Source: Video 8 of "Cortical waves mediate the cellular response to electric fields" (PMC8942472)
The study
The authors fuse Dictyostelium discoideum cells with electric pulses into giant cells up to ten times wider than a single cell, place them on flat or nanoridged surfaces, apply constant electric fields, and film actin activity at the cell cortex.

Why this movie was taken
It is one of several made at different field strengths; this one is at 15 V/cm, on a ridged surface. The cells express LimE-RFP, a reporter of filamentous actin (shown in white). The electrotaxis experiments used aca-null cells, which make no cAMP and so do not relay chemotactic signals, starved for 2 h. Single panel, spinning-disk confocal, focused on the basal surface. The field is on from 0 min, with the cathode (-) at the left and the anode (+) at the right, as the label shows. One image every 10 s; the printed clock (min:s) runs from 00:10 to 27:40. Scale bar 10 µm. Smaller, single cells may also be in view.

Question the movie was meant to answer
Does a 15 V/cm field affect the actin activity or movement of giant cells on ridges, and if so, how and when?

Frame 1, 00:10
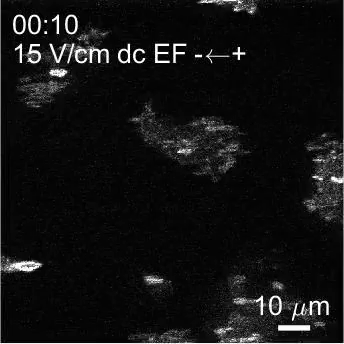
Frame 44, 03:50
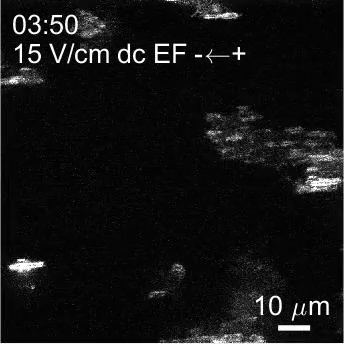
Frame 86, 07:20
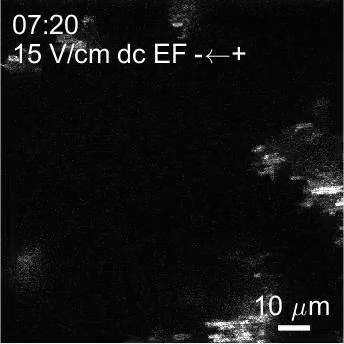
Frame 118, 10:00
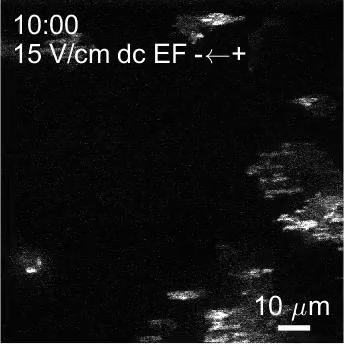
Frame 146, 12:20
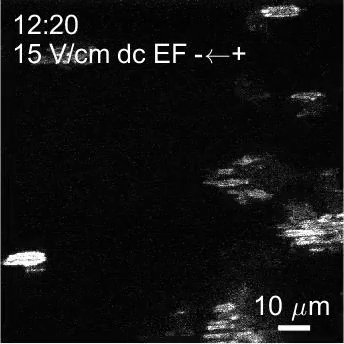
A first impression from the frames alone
Delayed reversal: the giant cell runs toward the anode for about 9 min, then turns and gradually strengthens a cathode-ward run. Seen: the cathode-facing end retracts until about 08:40, refires and protrudes from 09:00, and then stays the front to the end. Speed is higher after 21:30 (about 5-6 µm/min) than at 14:50-18:30 (about 3-4 µm/min). Established: single Dictyostelium cells usually move to the cathode and respond within minutes. Inference: in a large cortex near threshold, a weak field may have to overcome existing polarity before it can bias where actin refires, so the lag would reflect polarity memory rather than sensing time.

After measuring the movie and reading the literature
Giant cell turns toward cathode after nine minutes
One fused giant amoeba first moved away from the cathode, met a neighbouring cell, and about nine minutes after the field came on turned and moved toward the cathode for the rest of the film; the lag is like those already reported, and whether the field caused this turn is untested.

What cannot be tested comes first: the film starts with the field on, shows one reversal by one cell, and that cell was touching a neighbour when it turned. So whether the field caused the turn is open.

The turn itself is real. The film has two stage jumps, about 21 µm at 14:50 and 33 µm at 20:10. With these removed, the cathode-facing edge retracts about 41 µm toward the anode until 8:50, then advances toward the cathode to the end. Other cells stay in place around the turn, so it is not drift.

Two parts need correction. A run of the whole cell toward the anode is seen only for about 2.5 min, at nearly 8 µm/min. Then the leading end reaches a brighter giant cell at the frame edge and stays in contact until about 12:20; afterwards only the trailing edge can be followed. And the cathode-ward movement does not strengthen smoothly: the edge moves at 5.8 µm/min at 9-12 min, slows to 2.0, and ends near 5.7. The centroid does speed up, from 3.3 to 4.8 µm/min between the reader's windows.

LimE patches sat at the cathode-facing edge while it was still retracting, vanished at 8:30-8:40, and returned as it began to protrude.

For a field effect: 2 of 2 giants measured at 20 V/cm also took many minutes, about 8 in Video 6 and about 14 in Video 9, and 0 of 2 similar-sized giants at 10 V/cm ran. Against: after 9 min only 2 of 11 tracked labels in this movie move cathode-ward faster than 1 µm/min, and 5 move anode-ward faster than that, though labels are imperfect. I put ordinary slow electrotaxis at 50%, collision at 25% and spontaneous reversal at 25%.

Polarity memory is untested. The 20 V/cm giants lag without any opposing run, so an opposing front is not needed for a lag (inference).

The lag is ordinary. The source paper reports 5-10 min for direction and polarity, 20-25 min for steady migration, and stages of random motion and then retraction. It already argues that fields act on polarity establishment, and shows old fronts responding later. Nearest, single Dictyostelium at 15 V/cm reverse within 8-10 min of a field reversal; electrical memory has been measured. What is left is one confounded example of a giant starting anode-ward. I score it low.

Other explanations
1. Collision or crowding triggers or times the reversal (about 25% as main cause). For: contact begins at 2:20-2:30, edge speed falls from 7.9 to 3.1 µm/min afterwards, and the turn happens while the cells still touch. Against: about 6 min pass between contact and turn, and the later 18 min run stays cathode-ward. Untested: no collision-free giant at 15 V/cm.

2. Spontaneous reversal along the ridge axis, unrelated to the field (about 25%). For: 2 small cells run toward the anode at 10.5-18.5 and 11.5-13.8 min (+6.5 and +5.9 µm/min); another shuttles with net +1.1; the bottom giant moves about -0.2 µm/min until 20 min and -0.9 after. Against: the persistence of the run, and the right-hand giant also goes cathode-ward (about -2.3 after 20 min; label swaps make this approximate). Untested: the only field-free ridge movie opened is 9.5 min long.

3. Stage movement or drift. Excluded for the turn: the jumps fall at 14:50 and 20:10, and the bottom and left cells stay in place around 9 min. It would corrupt any uncorrected track.

4. The reader's polarity memory near threshold: a sub-form of the best explanation, untested. 2 of 2 giants at 20 V/cm lag about 8-14 min without an opposing run, so an opposing front is not needed for such a lag (inference).

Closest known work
Nearest, PMC6679393 (opened): single Dictyostelium at 15 V/cm; reversing the field reverses migration within 8-10 min, a span similar to that needed to reach maximum after first onset. Almost the same lag at the same field. Differs: small cells, population means, field reversal.

PMC8942472 (source; passages read): same giants and ridges, multi-minute lag, retraction before steady migration, front-dependent response times after reversal. Differs: 20 V/cm, no description of a giant moving anode-ward at onset.

PMC7500600 (opened): defines electrical memory; LimE shifts in 4.3 min after reversal; longer time in the field gives longer reversal time; cells make a new front at the other end or U-turn. Differs: single cells, 7 V/cm, memory acquired in the field.

PMC7213982 (abstract only): contact following in Dictyostelium; relevant only to the collision rival.

Left as new: one example of a giant moving anode-ward at onset of a constant 15 V/cm field and later turning, with contact as a confound.

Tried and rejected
Whole-movie tracking without stage correction: invalid because of the two jumps. First seeded tracker: merged the cell with neighbours, so area and anode edge were discarded. Watershed tracking: the central/right boundary is unreliable during contact, so anode-edge, area and whole-cell patch-polarity values at 2.5-14 min are not used. Labels of the right giant swap, so its speed is approximate and the 11-label count is approximate too. First Video 7 tracking failed and was redone. Latency against cell size or initial front: not testable with one cell.

